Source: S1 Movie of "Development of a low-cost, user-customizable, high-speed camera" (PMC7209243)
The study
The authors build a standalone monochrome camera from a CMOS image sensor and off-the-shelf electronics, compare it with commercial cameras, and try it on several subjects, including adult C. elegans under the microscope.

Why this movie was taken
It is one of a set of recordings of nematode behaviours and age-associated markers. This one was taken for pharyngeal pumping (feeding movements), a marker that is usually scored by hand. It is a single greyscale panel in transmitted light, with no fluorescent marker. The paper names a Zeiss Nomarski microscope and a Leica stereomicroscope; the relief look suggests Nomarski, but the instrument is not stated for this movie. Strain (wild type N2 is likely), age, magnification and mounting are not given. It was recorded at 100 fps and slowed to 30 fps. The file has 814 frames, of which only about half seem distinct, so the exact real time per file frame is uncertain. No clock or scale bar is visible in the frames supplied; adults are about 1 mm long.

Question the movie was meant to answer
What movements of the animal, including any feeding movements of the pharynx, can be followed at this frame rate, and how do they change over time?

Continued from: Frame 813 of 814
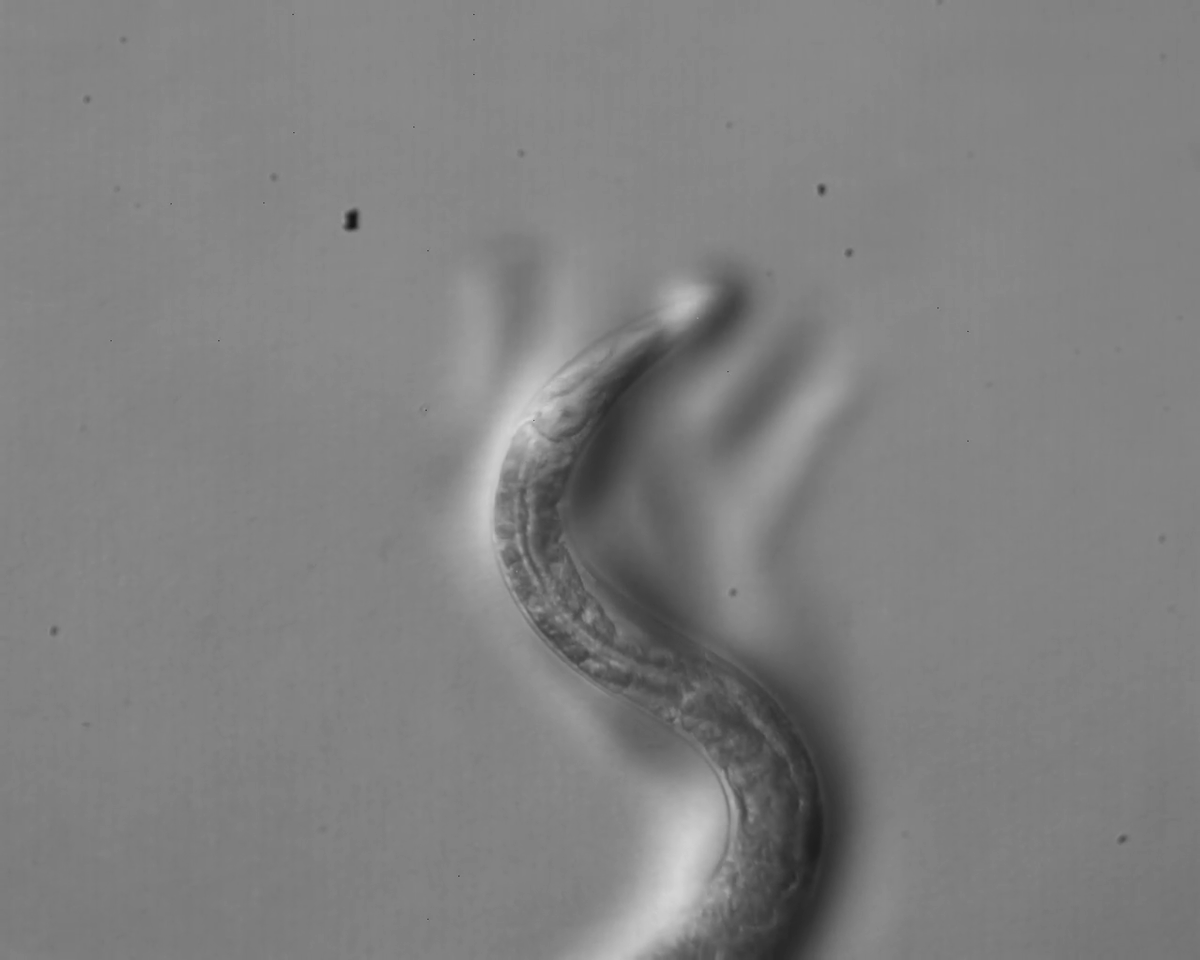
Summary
Two muscle systems work at once here: body-wall muscle bends the worm against its pressurised cuticle, and the pharynx feeds it. At 10 ms per file frame the file lasts about 8 s. From frame 1 to about 489 (0–4.9 s) the worm crept forward almost without pause, also while the stage carried it. Its bends stayed almost fixed relative to the furrows while the trunk slid through them, so contraction was probably travelling tailward. Its head added faster sweeps to this slower wave.

After a brief pause the worm backed up by about two and a half body widths, most of it between frames 505 and 577 (0.7 s), then stalled and swept its head to both sides. From about 645 it crawled forward again. Its head curl became a body bend, and by frame 813 it was reaching in a new direction. Wherever the bulb was sharp, the grinder kept opening and closing. The intestine showed no visible peristalsis.

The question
The movie answers it. Forward crawling (1–489 and 645–813), reversal (505–577) and foraging sweeps (205–279, 389–489, 577–679) can be followed, with rapid head movements nested in slower locomotion.

Pumping can be followed too. The grinder's dark centre widens and shifts about a tenth of a body width toward the head, then returns, at least 25 times, on average every 19.6 file frames. At 10 ms per file frame that is about 5.1 strokes a second, within the 200–300 a minute reported for worms with food (PMC11427329) and far above the basal 0.5 a second off food (PMC13399524). At 5 ms it would be about ten a second, twice the normal rate, so the longer timescale is likely. The rate did not visibly change between forward crawling, the first half of the reversal, the stall and the restart. Strokes are hidden when the stage moves or the bulb leaves focus (15–45, 281–295, 457–475, 549–575, 627–650, 767–777). With one animal of unstated age, nothing can be said about ageing.

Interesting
1. Pumping kept its beat while locomotion changed direction: strokes after the reversal fell within about three file frames of the rhythm before it. In other work, mechanical insult reduces pumping (PMC10973875), so this reversal was probably not a strong touch response. I am confident of the rhythm, less so of the cause. Record pumping through spontaneous and touch-evoked reversals with the bulb kept in focus.

2. The reversal ended in a change of heading without a deep omega turn. The nose pointed along the neck at 455 but toward the other tracks at 813, after the junction had regained about the same place. It could be local search or avoidance. I am confident of the sequence, not its cause. Track untouched worms with the stage still, with and without food or old furrows.

3. Broad head curls (143–205, 679) became body bends as the worm advanced, whereas quick tip sweeps and hooks (231–279, 469–517) opened without leaving one. Commands for exploring and steering may differ, or the outcome may depend on crawling speed. Moderately sure, from few events. Measure curvature along the body while imaging calcium in head and B-type motor neurons.

4. The nose repeatedly left focus while the trunk stayed sharper (389–455, 813), suggesting three-dimensional foraging. Moderately sure, since uneven agar or refocusing could contribute. Image several focal planes at once.

